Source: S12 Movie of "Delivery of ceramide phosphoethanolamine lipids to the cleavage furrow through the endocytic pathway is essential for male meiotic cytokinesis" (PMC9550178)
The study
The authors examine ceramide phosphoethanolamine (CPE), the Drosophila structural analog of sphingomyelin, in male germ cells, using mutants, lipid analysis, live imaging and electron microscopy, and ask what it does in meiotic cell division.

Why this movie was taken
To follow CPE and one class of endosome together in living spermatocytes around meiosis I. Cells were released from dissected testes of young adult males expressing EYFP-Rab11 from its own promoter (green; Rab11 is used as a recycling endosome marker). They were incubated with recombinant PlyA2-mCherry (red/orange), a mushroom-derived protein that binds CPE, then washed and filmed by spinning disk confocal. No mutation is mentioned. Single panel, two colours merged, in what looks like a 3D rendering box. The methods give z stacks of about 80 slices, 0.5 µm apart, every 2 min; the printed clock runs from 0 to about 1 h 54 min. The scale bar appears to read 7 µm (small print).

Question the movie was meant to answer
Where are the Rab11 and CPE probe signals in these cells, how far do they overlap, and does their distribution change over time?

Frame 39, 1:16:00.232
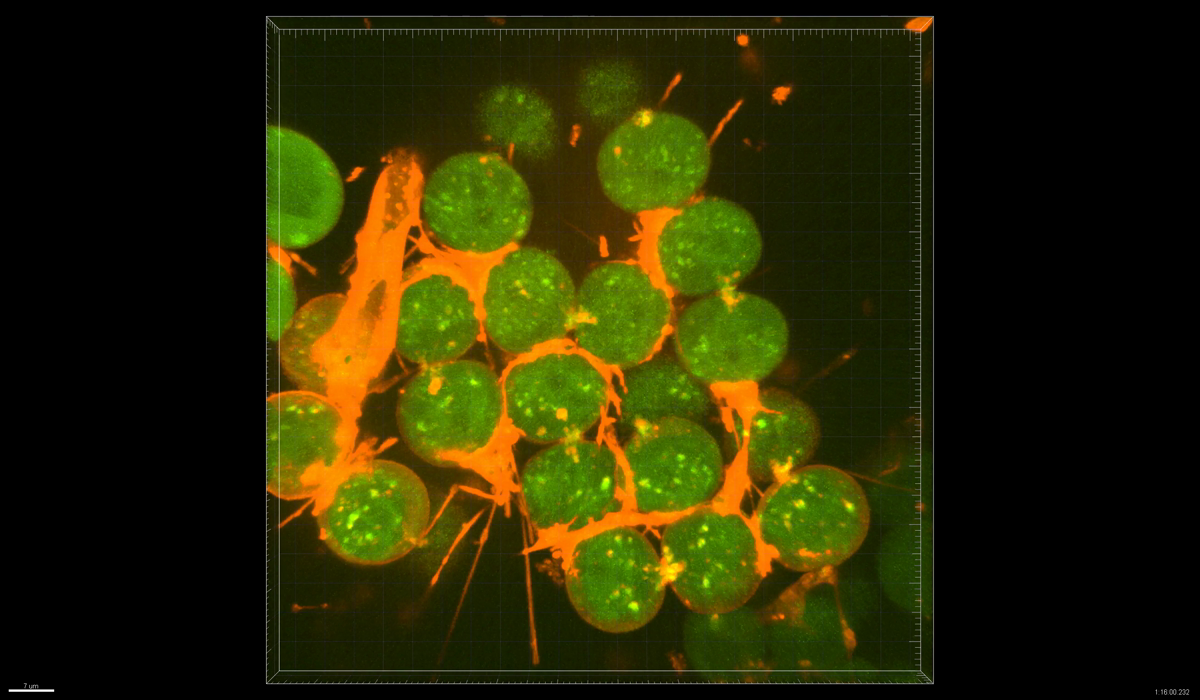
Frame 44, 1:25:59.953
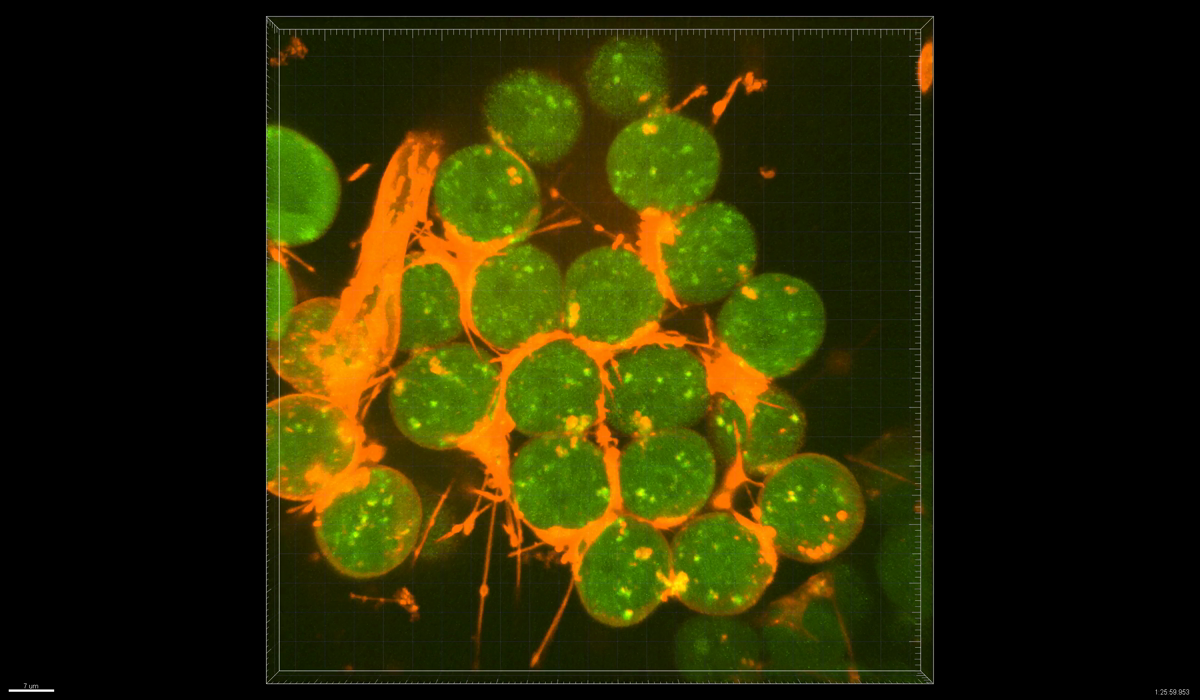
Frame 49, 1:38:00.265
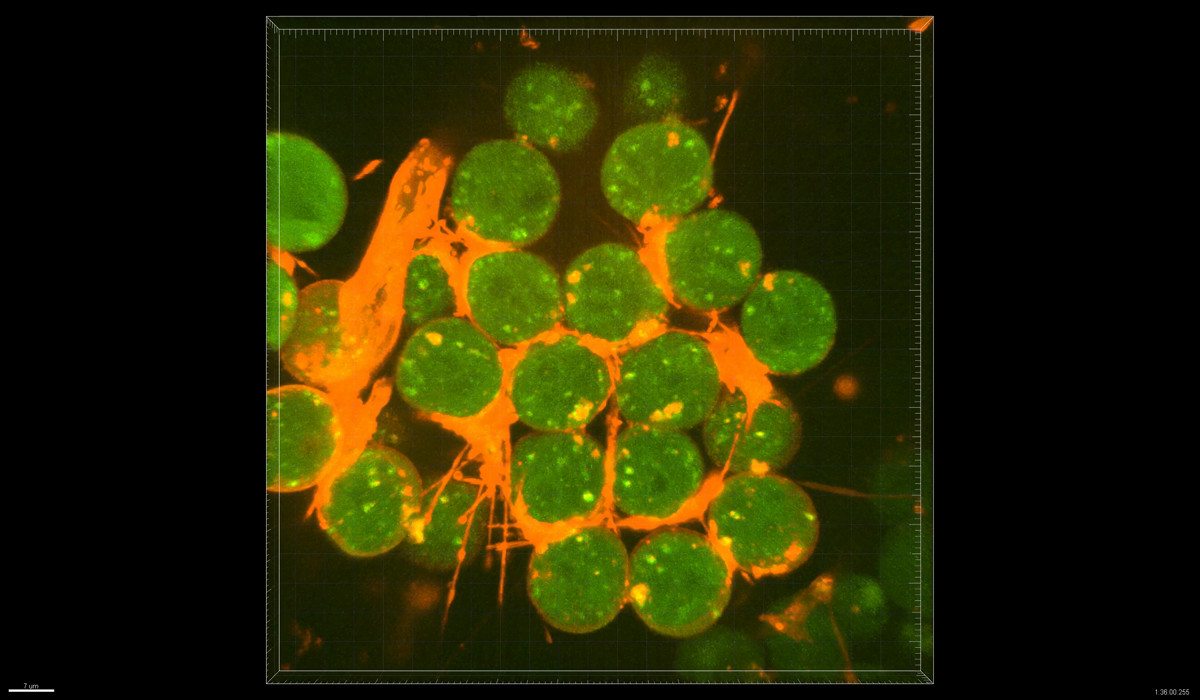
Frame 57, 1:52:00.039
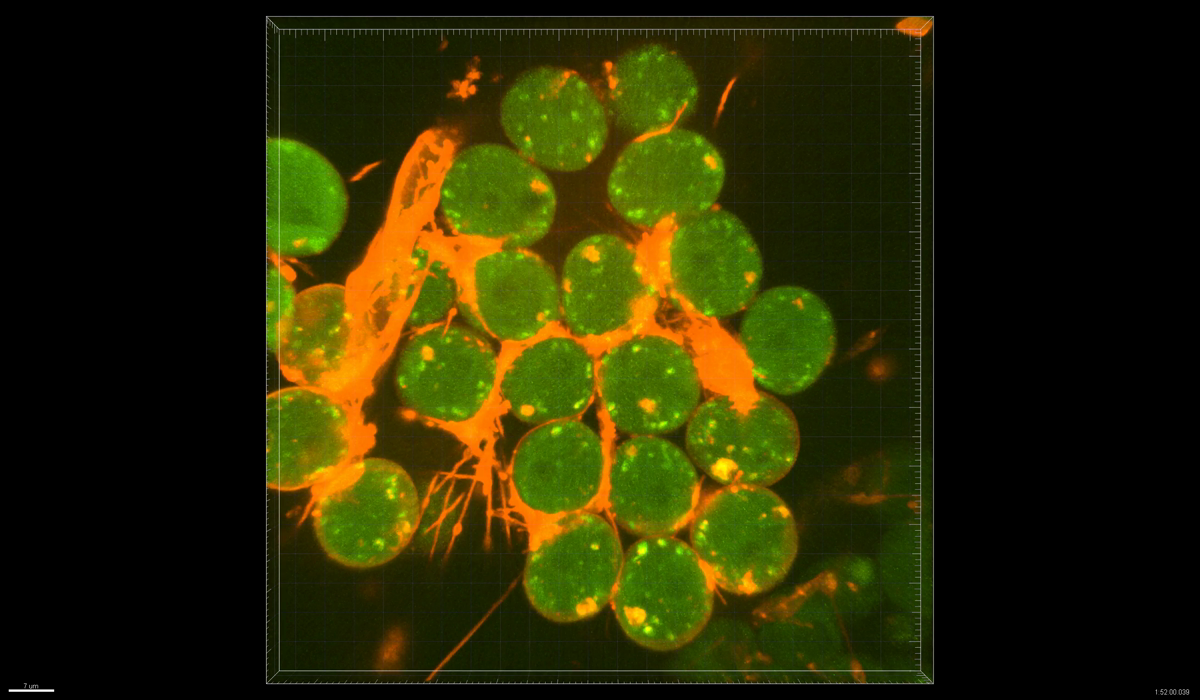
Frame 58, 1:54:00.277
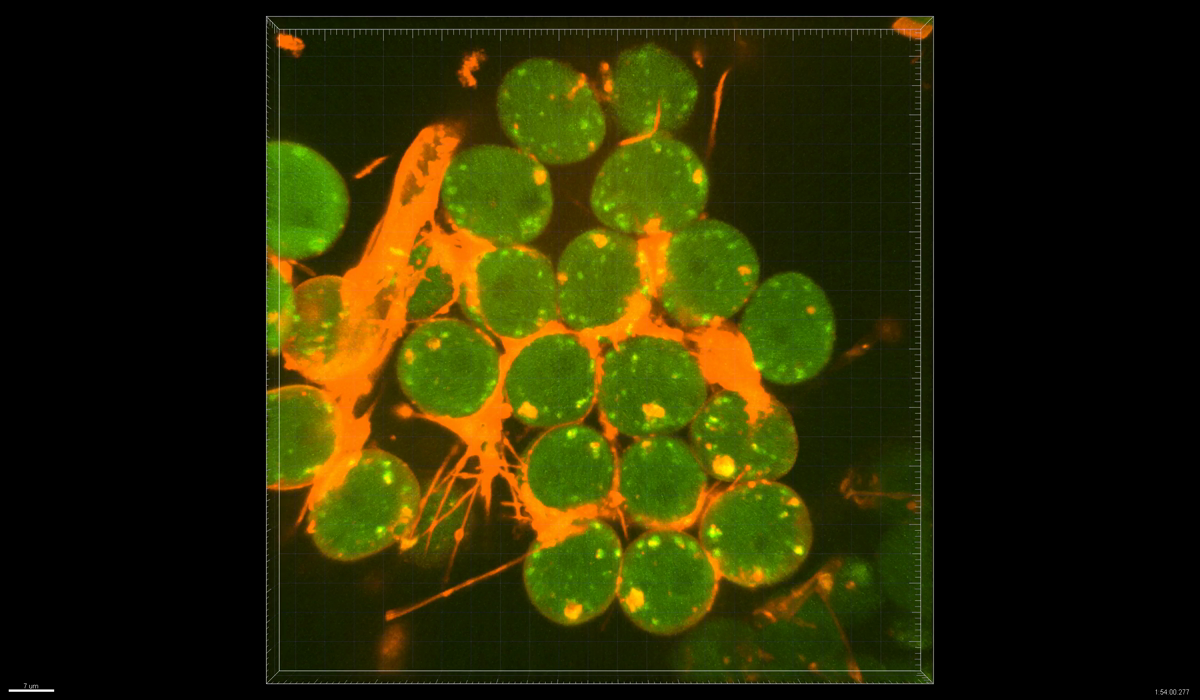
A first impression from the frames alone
The large CPE-rich body is inherited unequally by sister cells in most pairs. Frames: after neck clearance, the dominant body lies in one daughter: right-hand in the central pair, upper in both middle pairs and in the right-edge pair, lower in the left pair. The lowest pair has bodies in both daughters, but the right-hand one is larger. The lower daughter of the left-hand middle pair shows only a small body late. Inference: a single coalescing cluster at a narrow neck must fall to one side, so the inequality could be random. It could also be directed, for example by an older centrosome or by the intercellular bridge. Unequal inheritance of endosomal membrane between meiosis I sisters could affect their membrane supply at meiosis II. Depth effects could hide bodies in deeper daughters.

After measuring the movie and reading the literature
Sister cells often split endosome cluster unequally
After a fly sperm-precursor cell divides, the clump of lipid-carrying vesicles at the dividing neck ends up mostly in one sister cell in 5 of the 7 pairs that could be scored in this movie, while the other 2 pairs split it; why is not tested.

The deciding test, total probe per daughter from raw stacks with a centriole marker, could not be run; two automated attempts at daughter totals failed. What follows compares only the largest body in each sister.

During meiosis I in fly males, endosomes carrying the CPE probe and Rab11 collect at the cleavage furrow. The source paper reports this and plots the furrow fraction. Here I ask where that material goes.

Followed frame by frame, it draws together into one to a few masses and leaves the neck. In 5 of 7 scorable pairs the larger body lies mainly in one sister, at about 0.70 to 0.88 of the probe in the two largest bodies. The central mass is seen crossing whole into the right cell at frames 40-44. Three pairs (left middle, right middle, right edge) are supported by two-sister numbers in at least two frames; central and top left have one each. In 2 of 7 pairs the mass splits: the lowest pair ends near even (0.56), and the upper-right pair starts near even and then reverses. Three more of the ten pairs were hidden, deep or out of field. The first reader's 'most pairs' therefore holds narrowly, and the sister usually has a smaller body, not none.

Several measurements cut the other way. Top left reads in the opposite sense at frame 46, lowest reads 0.81 at frame 52, and bodies vanish for single frames. The right-middle share grows after separation, so later local growth contributes. Depth is compatible with two of the five unequal pairs, neutral in one, and contradicted by two whose receivers were the dimmer daughters.

In the Rab7 movie S11, 2 of 3 pairs looked uneven and 1 even, by eye. Four other opened movies could not be scored.

The mechanism is untested. Chance sharing of a few lumps is my preferred inference, but the binomial sketch does not prove it: the observed count is plausible for 2 or 4 equal units and improbable for 3, 6 or 8, and the unit number is unknown. Directed segregation, known for Sara endosomes in fly sensory precursors, is neither supported nor excluded. Fusion making inheritance unequal is known for phagosomes.

I found no mention of sister inheritance in the source text searched, Fig 6, S9 Fig or the response letters; Figs 5, 7 and 8 were not opened. What remains new is a small descriptive case.

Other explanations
1. Unequal later coalescence or growth of similarly inherited small vesicles, about 15% as main cause. For: right-middle share rises 0.72 to 0.85; upper-right order reverses. Against: the central mass is seen crossing whole and left-middle is 0.88 by frame 46.
2. Depth or occlusion, about 15% as main cause. For: single-frame vanishing; the top-left receiver is the brighter daughter (92 vs 88) and the lower daughter of the left-middle pair was dim early. Against: the right-middle receiver was the dimmer daughter at neck clearance, the right-edge receiver is dimmer late (85 vs 92), central sisters are equal (91 vs 91). So 2 of 5 unequal pairs go against it, 1 is neutral, 2 are compatible. Green brightness is only a proxy for depth.
3. Directed segregation (older centrosome, bridge, spindle), about 10%. For: directed dispatch exists in fly sensory precursors (PMC5467175). Against: 2 of 7 pairs split. The required test, a mother-centriole or polarity marker across many pairs, cannot be run here, so this is not excluded.
4. Probe-induced clumping by added PlyA2-mCherry: affects body size, not side; no scorable probe-free movie, so untested.

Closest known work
Nearest opened paper: PMC5467175 (passages read): fly Sara endosomes go to the central spindle and are dispatched to one daughter in sensory organ precursors. Same: midzone gathering, then one-sided departure. Differs: directed, polarity-driven, fate-asymmetric division.
PMC2535564 (passages read): phagosome fusion before macrophage-like cell division makes cargo inheritance unequal, while beads follow chance. Same principle as the inferred mechanism; different cell and cargo.
PMC9550178 (source; passages, Fig 6, S9 Fig): furrow accumulation, not fate after the neck clears.
Abstracts only: PMC13475681 (asymmetric CD133 recycling endosomes, centriole age, neuroblastoma), PMC9713428 (asymmetric organelle partition, nematode spermatocytes), PMC4006750 (Rab11 at the fly spermatocyte furrow).
Left as new: only the description that in fly meiosis I the furrow endosome mass went mainly to one sister in 5 of 7 scorable pairs of one movie and split in 2 of 7.

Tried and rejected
Whole-daughter probe totals with interpolated circles and auto-fitted circles plus top-hat: both missed visible bodies or picked up somatic coat, so unused. First hand-seeded threshold merged coat with sister bodies; replaced by a check. Pair scoring in S13, S15, S16, S18 abandoned. My earlier statement that about 1-4 units suffices for chance is withdrawn: 3 units gives 0.013.

